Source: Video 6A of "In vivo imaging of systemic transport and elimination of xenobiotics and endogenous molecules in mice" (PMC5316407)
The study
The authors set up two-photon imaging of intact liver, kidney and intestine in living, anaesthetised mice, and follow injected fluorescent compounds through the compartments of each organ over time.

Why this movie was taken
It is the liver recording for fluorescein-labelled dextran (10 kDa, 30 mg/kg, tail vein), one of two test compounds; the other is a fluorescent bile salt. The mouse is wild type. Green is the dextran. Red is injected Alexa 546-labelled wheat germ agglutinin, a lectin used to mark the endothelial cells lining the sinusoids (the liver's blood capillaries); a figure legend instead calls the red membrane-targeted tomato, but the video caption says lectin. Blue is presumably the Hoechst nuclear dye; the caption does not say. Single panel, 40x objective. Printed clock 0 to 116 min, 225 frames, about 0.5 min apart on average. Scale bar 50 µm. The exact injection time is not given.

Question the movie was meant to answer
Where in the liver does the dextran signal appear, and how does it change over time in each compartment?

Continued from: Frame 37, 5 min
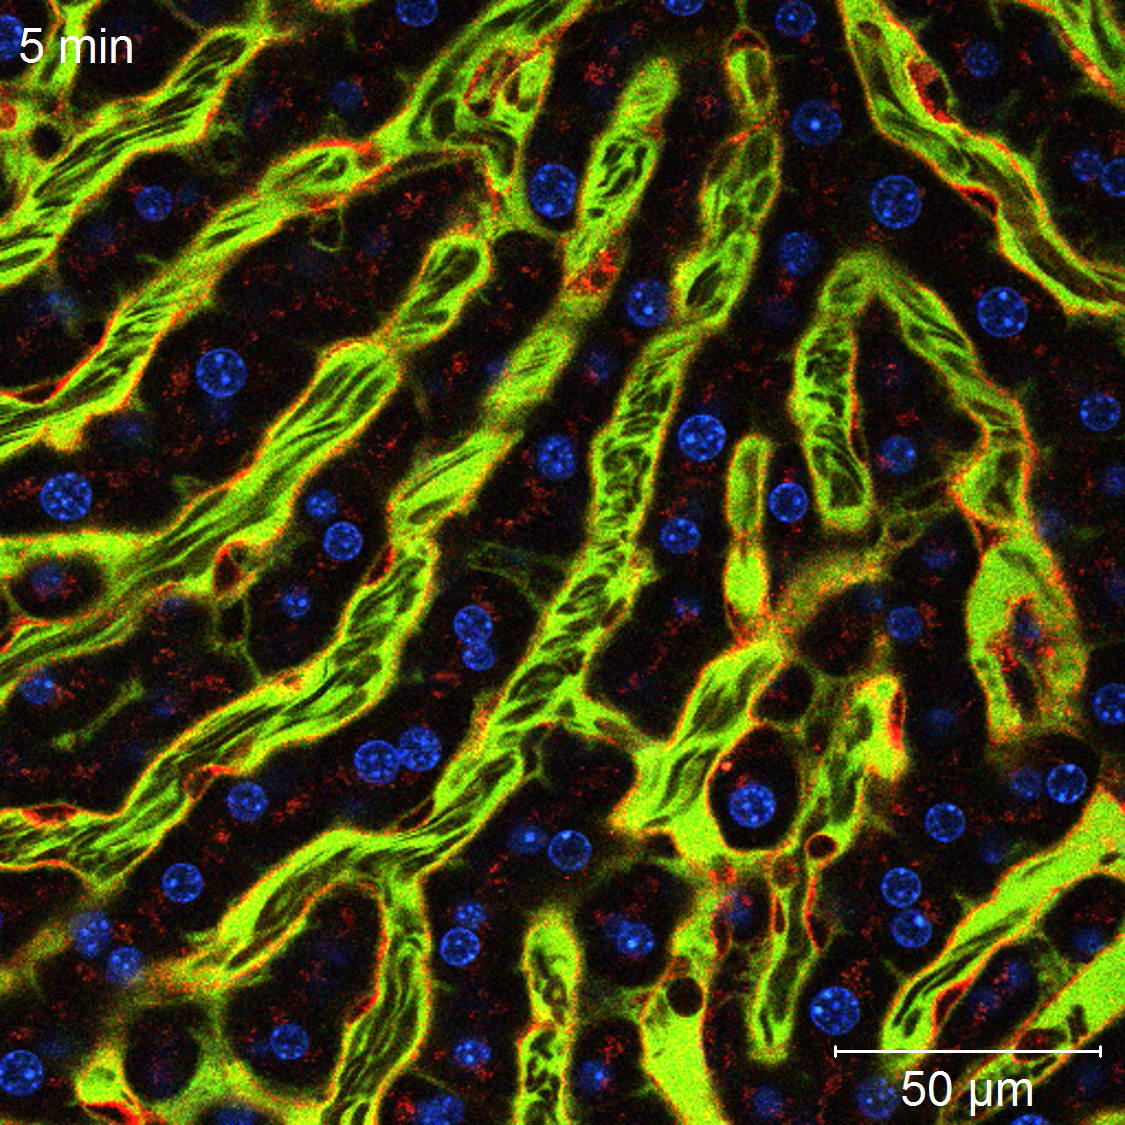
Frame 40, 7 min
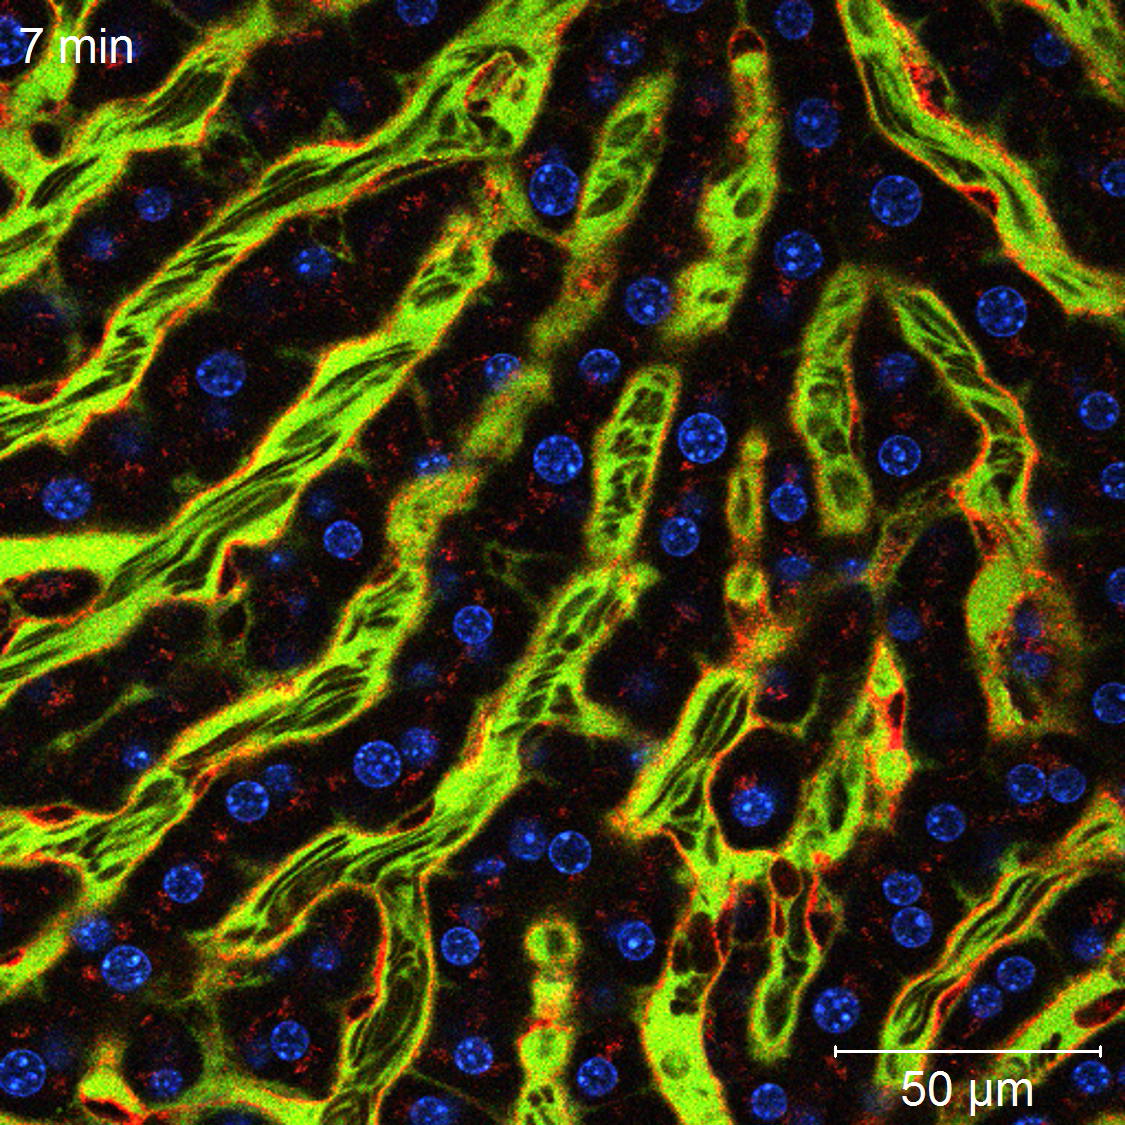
Plasma dextran continues to decline gently, and by 7 min sinusoids that stay in focus are back to about the level they had before the rise at 3 min; shifting erythrocyte shadows show that perfusion continues. Several central sinusoids now look faint or broken, and the arch has separated again, but hepatocyte nuclei appear and vanish alongside them while a neighbouring sinusoid becomes continuous. The tissue has therefore moved through focus, which adds to the apparent dimming; neither vessel closure nor local dextran clearance is needed to explain the broken segments.

At the branch mouth beside the encircled hepatocyte, at least one round, lectin-rimmed body remains, still favouring an adherent leukocyte or resident cell. The body in the neighbouring sinusoid is no longer recognisable at its former place, and lectin-rimmed profiles now lie closer to the branch point. It may have moved, or a different depth is showing other cells, so its firm adhesion is less certain.

The body between dextran lanes in the right-hand sinusoid now shows two faint nuclei, which weakens the single-Kupffer-cell reading and favours several cells or tissue between joining branches. Hepatocyte interiors and puncta gain no dextran, and no canalicular network appears.

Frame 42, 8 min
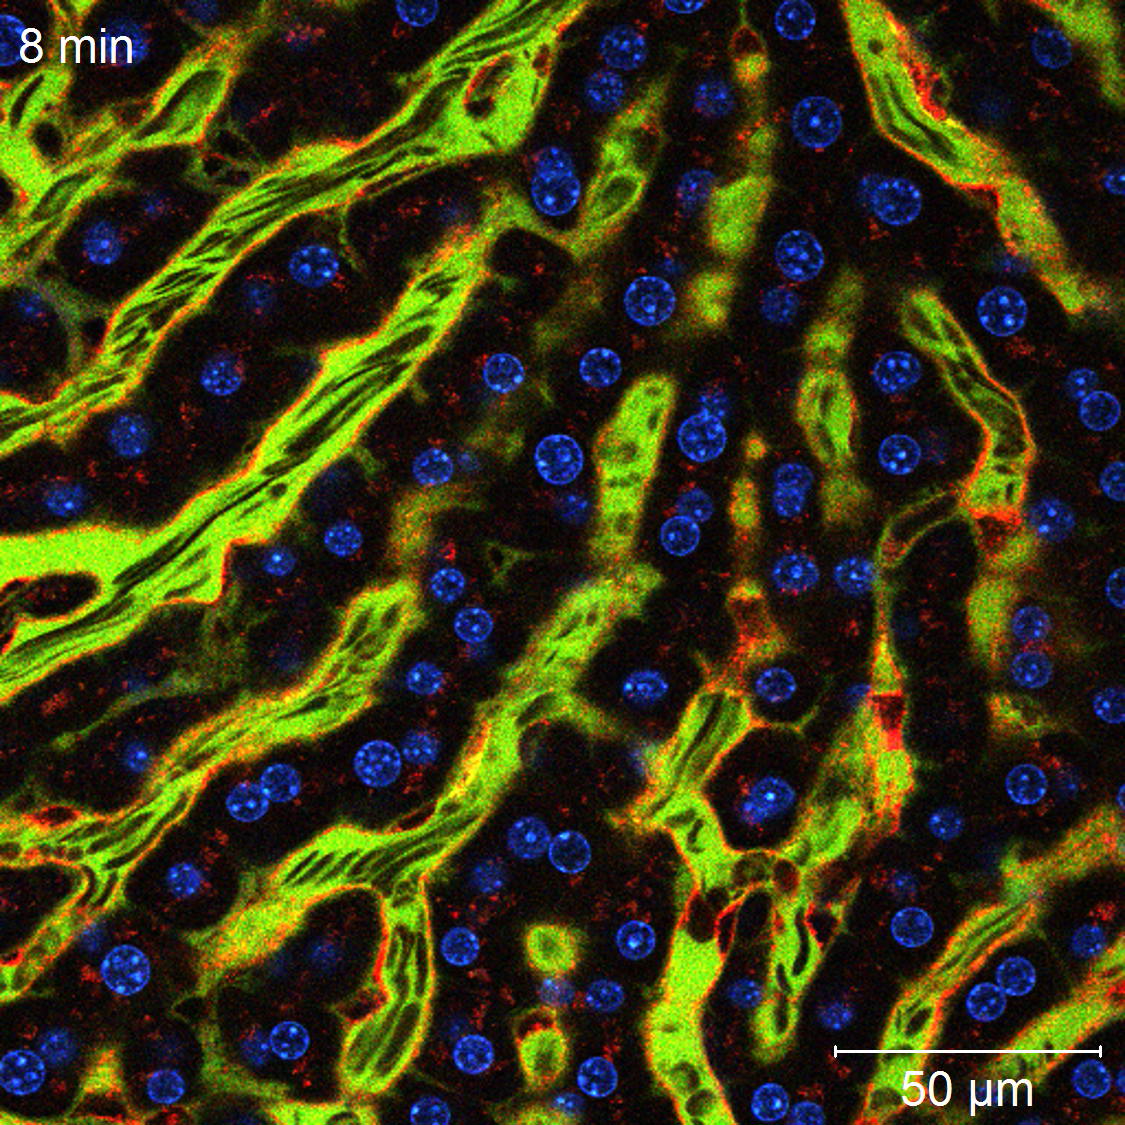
The liver remains in its vascular and extracellular phase. Sinusoids that stay sharply in focus are nearly as dextran-rich as at 7 min, and their erythrocyte shadows keep rearranging, so any clearance over this short interval is small and there is no stasis. Central sinusoids fade while many hepatocyte nuclei sharpen around them, again a depth shift rather than vessel closure.

That shift helps identify the body in the right-hand sinusoid: its two nuclei are now round, crisp and hepatocyte-sized, with little dextran around them. It is probably a binucleate hepatocyte beside or beneath the vessel, so the Kupffer-cell suggestion now looks unlikely.

Lectin-rimmed round bodies again crowd the branch mouth beside the encircled hepatocyte. Just beyond one, plasma is nearly cell-free although blood cells occupied that stretch moments earlier, fitting intermittent, partial obstruction.

The once-isolated strand now seems to extend toward dextran haze near a sinusoid, favouring an extracellular recess or obliquely cut vessel over a canaliculus. Hepatocyte interiors still gain no detectable dextran.

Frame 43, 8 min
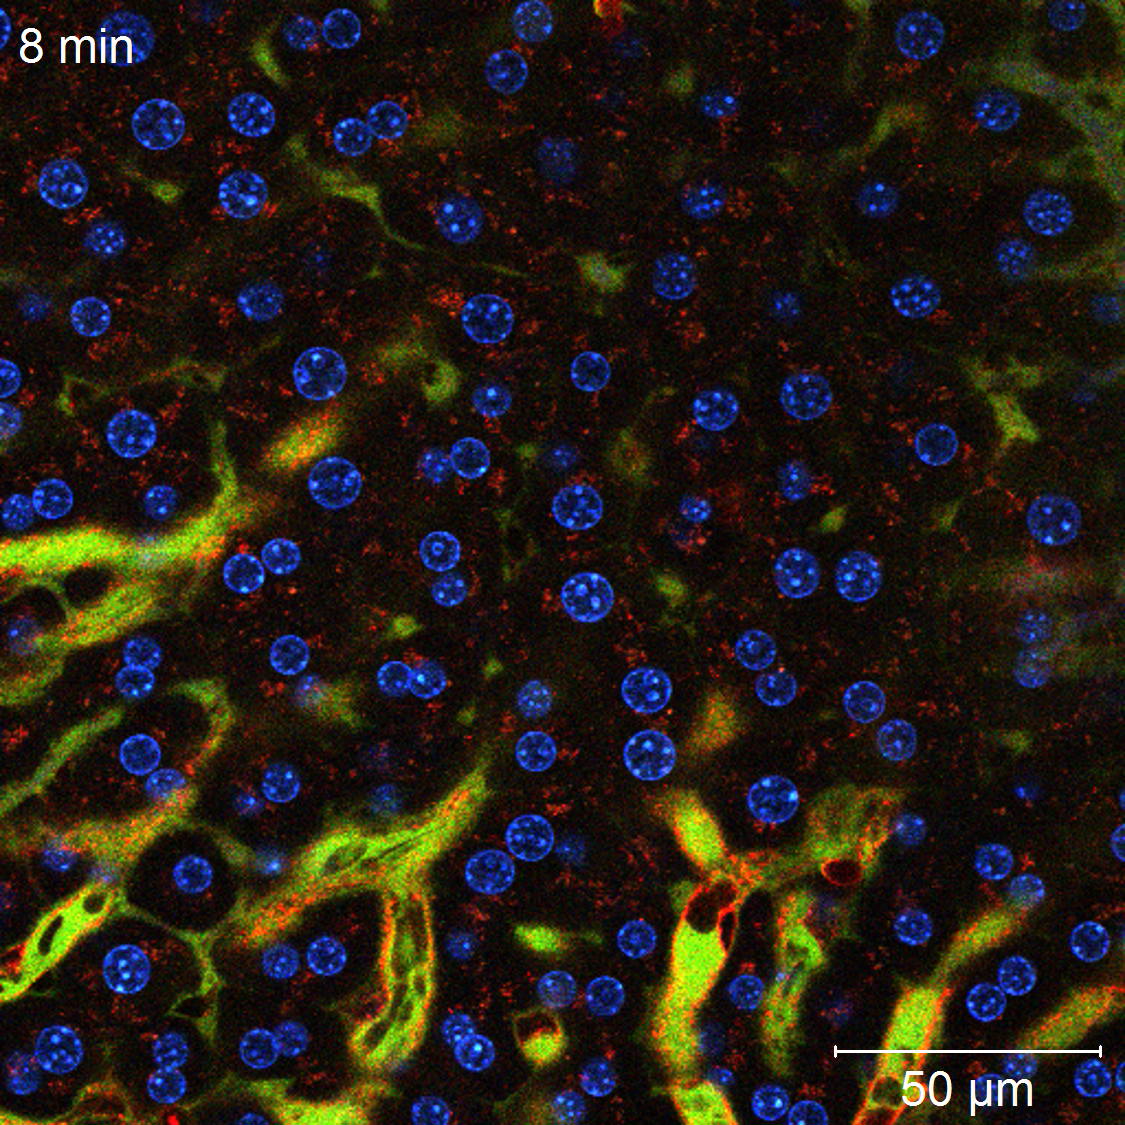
The liver has not lost its perfusion or its dextran: the tissue has shifted in depth, so the plane now cuts mostly through hepatocytes. Long sinusoids disappear from the upper field while a dense set of crisp hepatocyte nuclei, many paired, takes their place. Sinusoids still in focus in the lower field remain dextran-rich, which argues against sudden clearance or vessel closure. The new plane may lie nearer the capsule, but its depth is unknown.

This view samples many more hepatocyte interiors, and they remain dark; their puncta are plentiful but show no clear dextran gain. Small dextran patches between cells are probably grazed sinusoids or extracellular recesses, and they form no canalicular network. In the lower left, thin dextran strands outline much of one hepatocyte, supporting access to its surface through the space of Disse. The formerly isolated strand looks broken and separate again, so its suggested link to a sinusoid is unconfirmed.

Lectin-rimmed bodies persist at the branch mouth, beside nearly cell-free plasma, so lodged leukocytes remain plausible.

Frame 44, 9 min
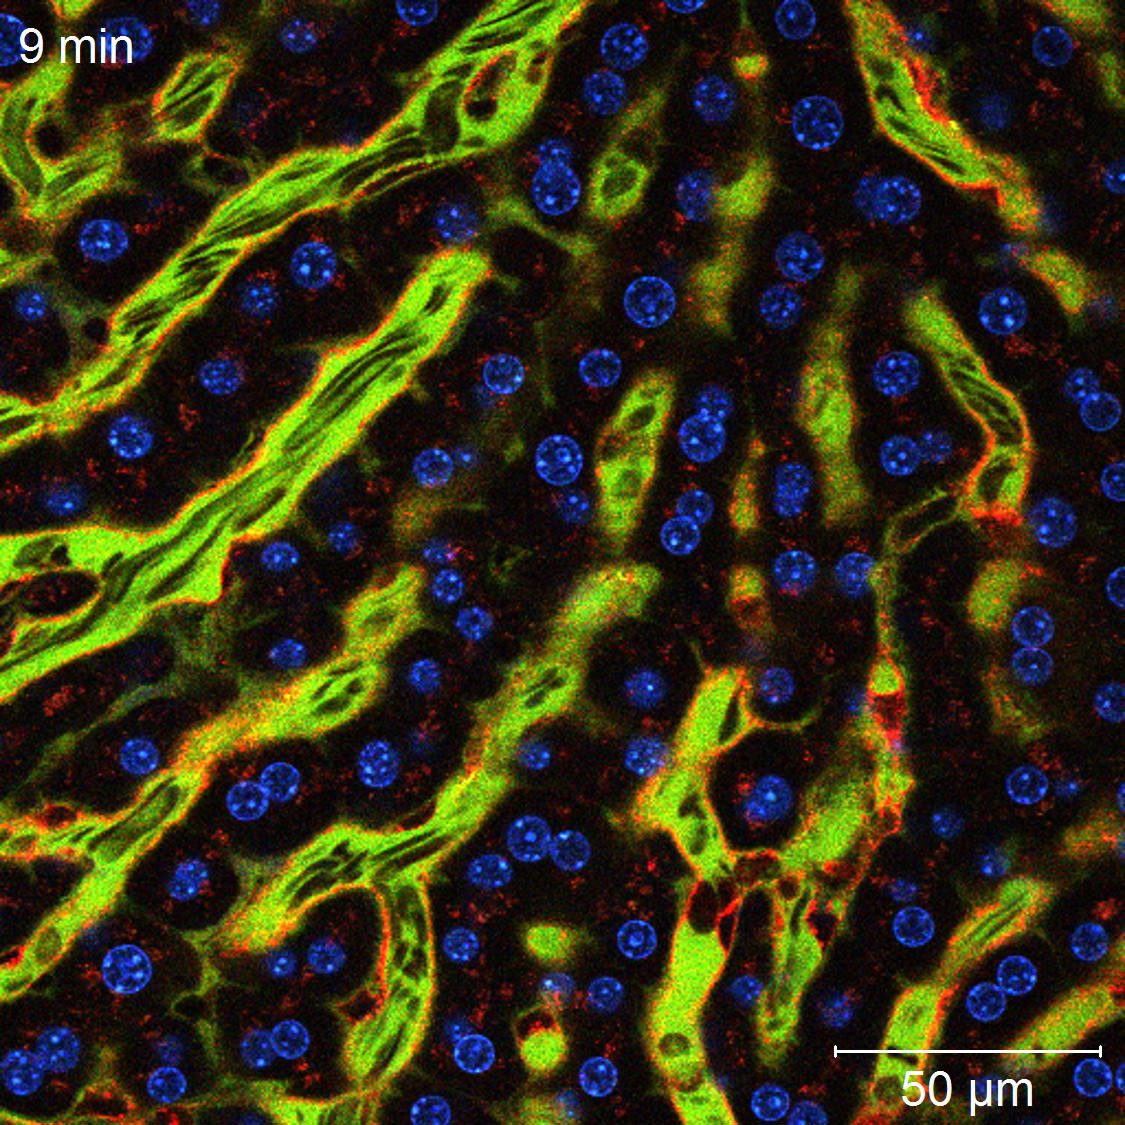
The liver is still holding dextran in its perfused sinusoids at about 9 min. As the plane returns to a vessel-rich depth, long sinusoids reappear across the upper field, as dextran-bright as those that had stayed in focus. This confirms that their disappearance was a depth change, not closure or clearance. Dark, elongated blood-cell streaks follow the vessel axes, as expected for erythrocytes flowing through plasma. The widest sinusoid divides around a lectin-rimmed island that excludes dextran, probably tissue between two branches.

The paired nuclei to the right now lie beside, not inside, a dextran-filled lumen, supporting a binucleate hepatocyte. Lectin-rimmed bodies still crowd the branch mouth below the encircled hepatocyte, so they are probably lodged leukocytes or resident cells.

Fine dextran spurs leave the sinusoid edges, consistent with the space of Disse and its recesses. Hepatocyte interiors stay dark, the puncta gain no clear dextran, and the isolated strand is only faint fragments; no canalicular network has formed.

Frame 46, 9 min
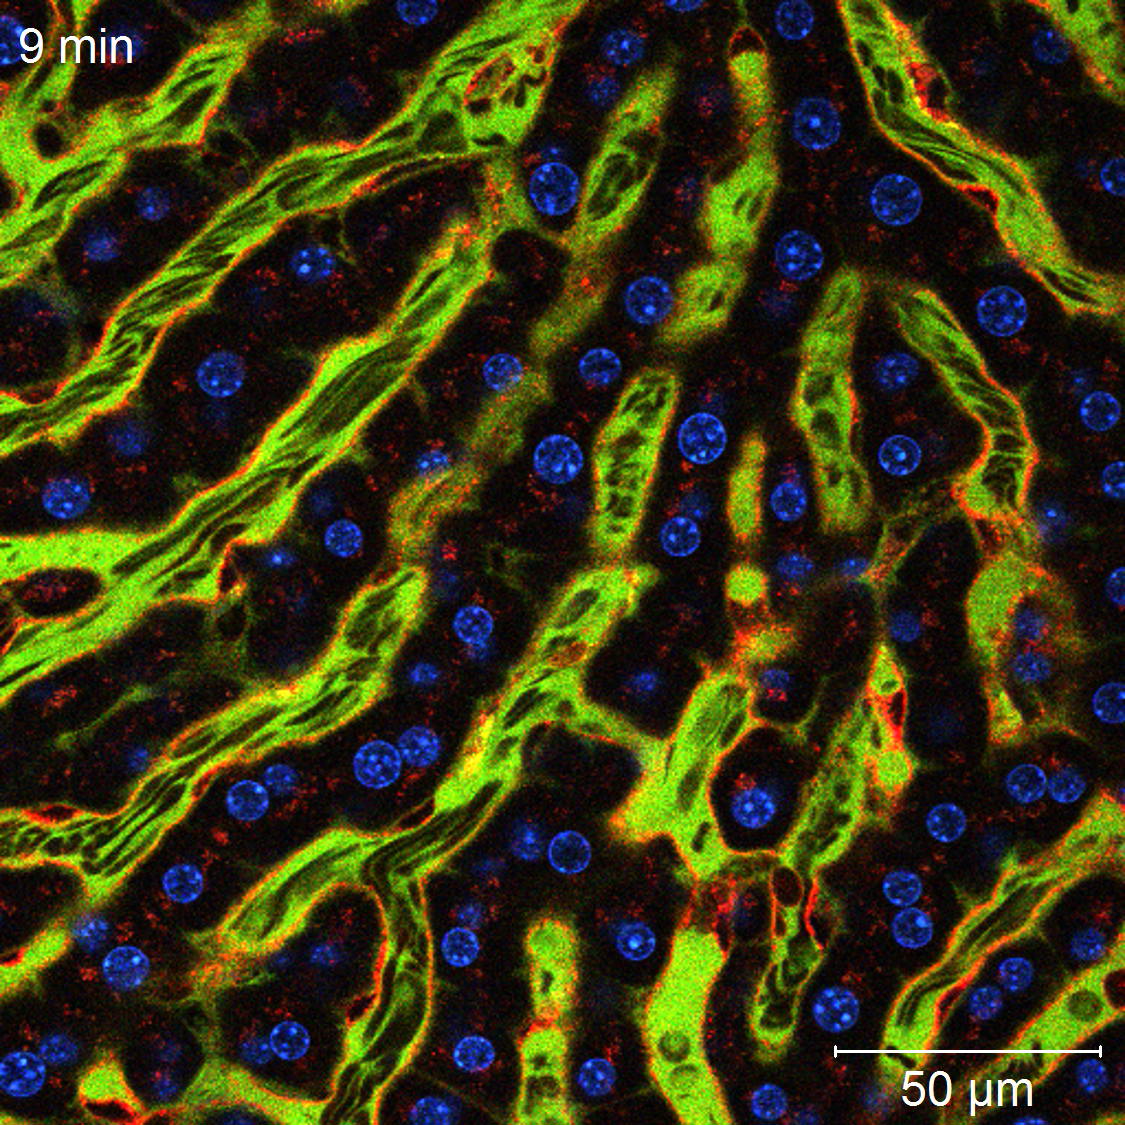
The liver still holds dextran in perfused sinusoids, with no loss beyond flicker. The plane has moved further into the sinusoidal network, so several broken vessels now run as long channels with sharp lectin-lined walls. A short cross-link also appears between the central sinusoid and the one left of the encircled hepatocyte, most likely revealed by depth rather than newly opened.

Where the lower-left sinusoid forks, erythrocyte shadows first run mainly along the side arm, then bend sharply into or out of the descending branch. Blood cells thus use both routes in varying proportion, although stills cannot give flow direction. By contrast, the sinusoid below the encircled hepatocyte stays almost cell-free, and a round, unsmeared body about 7 µm across remains near the same place within it. Slow flow there is plausible, fitting partial obstruction by the lectin-rimmed bodies upstream or downstream.

Hepatocyte interiors and puncta gain no clear dextran. Fine strands between hepatocytes shorten or fade as the plane shifts, as extracellular recesses would, and no canalicular network appears.

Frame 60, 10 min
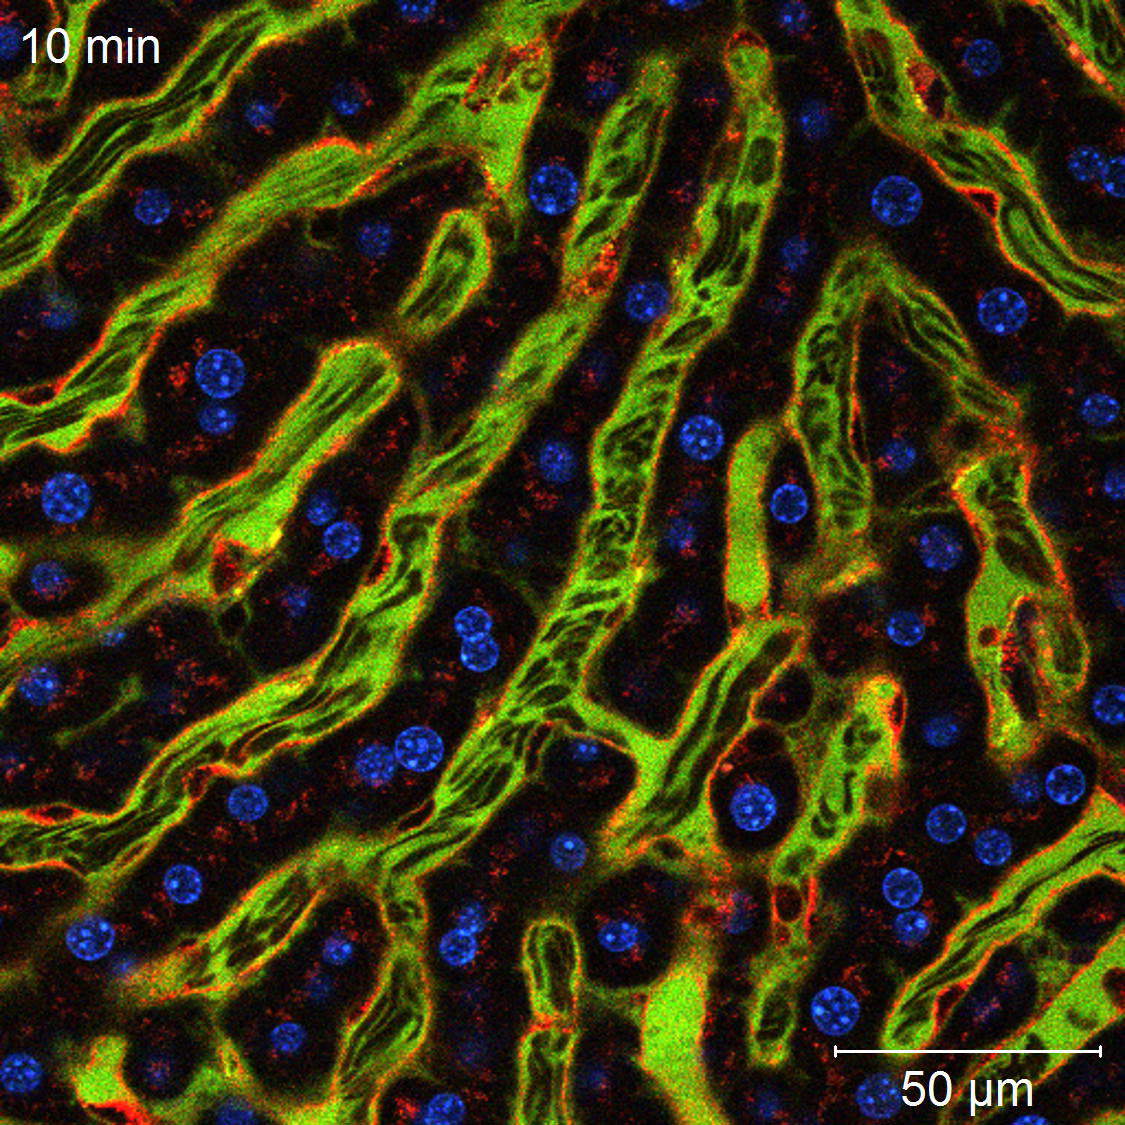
The sinusoidal network is still perfused, but its plasma dextran is now measurably draining: over about a minute, in matched planes, both cell-rich and cell-free plasma dim by several per cent, well below the peak at 4 min. The plane cuts two central sinusoids lengthwise, turning fragments into long channels crowded with erythrocyte shadows. Meanwhile, a sinusoid to their left splits, rejoins and splits again as nuclei around it change, so focus movement explains this better than constriction.

Erythrocytes are unevenly shared. The sinusoid below the encircled hepatocyte and a short one above it hold almost cell-free plasma, while their neighbours are packed. Plasma skimming at branches or partial obstruction could cause this. The round body in the lower sinusoid is no longer visible, so its lasting adhesion is unproven.

A few compact spots rich in both dextran and lectin now stand out along the central sinusoid walls, brighter than the plasma beside them. They may be endothelial or Kupffer cells starting to take up dextran, although overlap of lectin and plasma signals could contribute. The dextran-free island in the wide left sinusoid now shows a nucleus, supporting a hepatocyte between branches. Hepatocyte interiors and puncta gain no clear dextran; fine strands remain local, without a canalicular network.

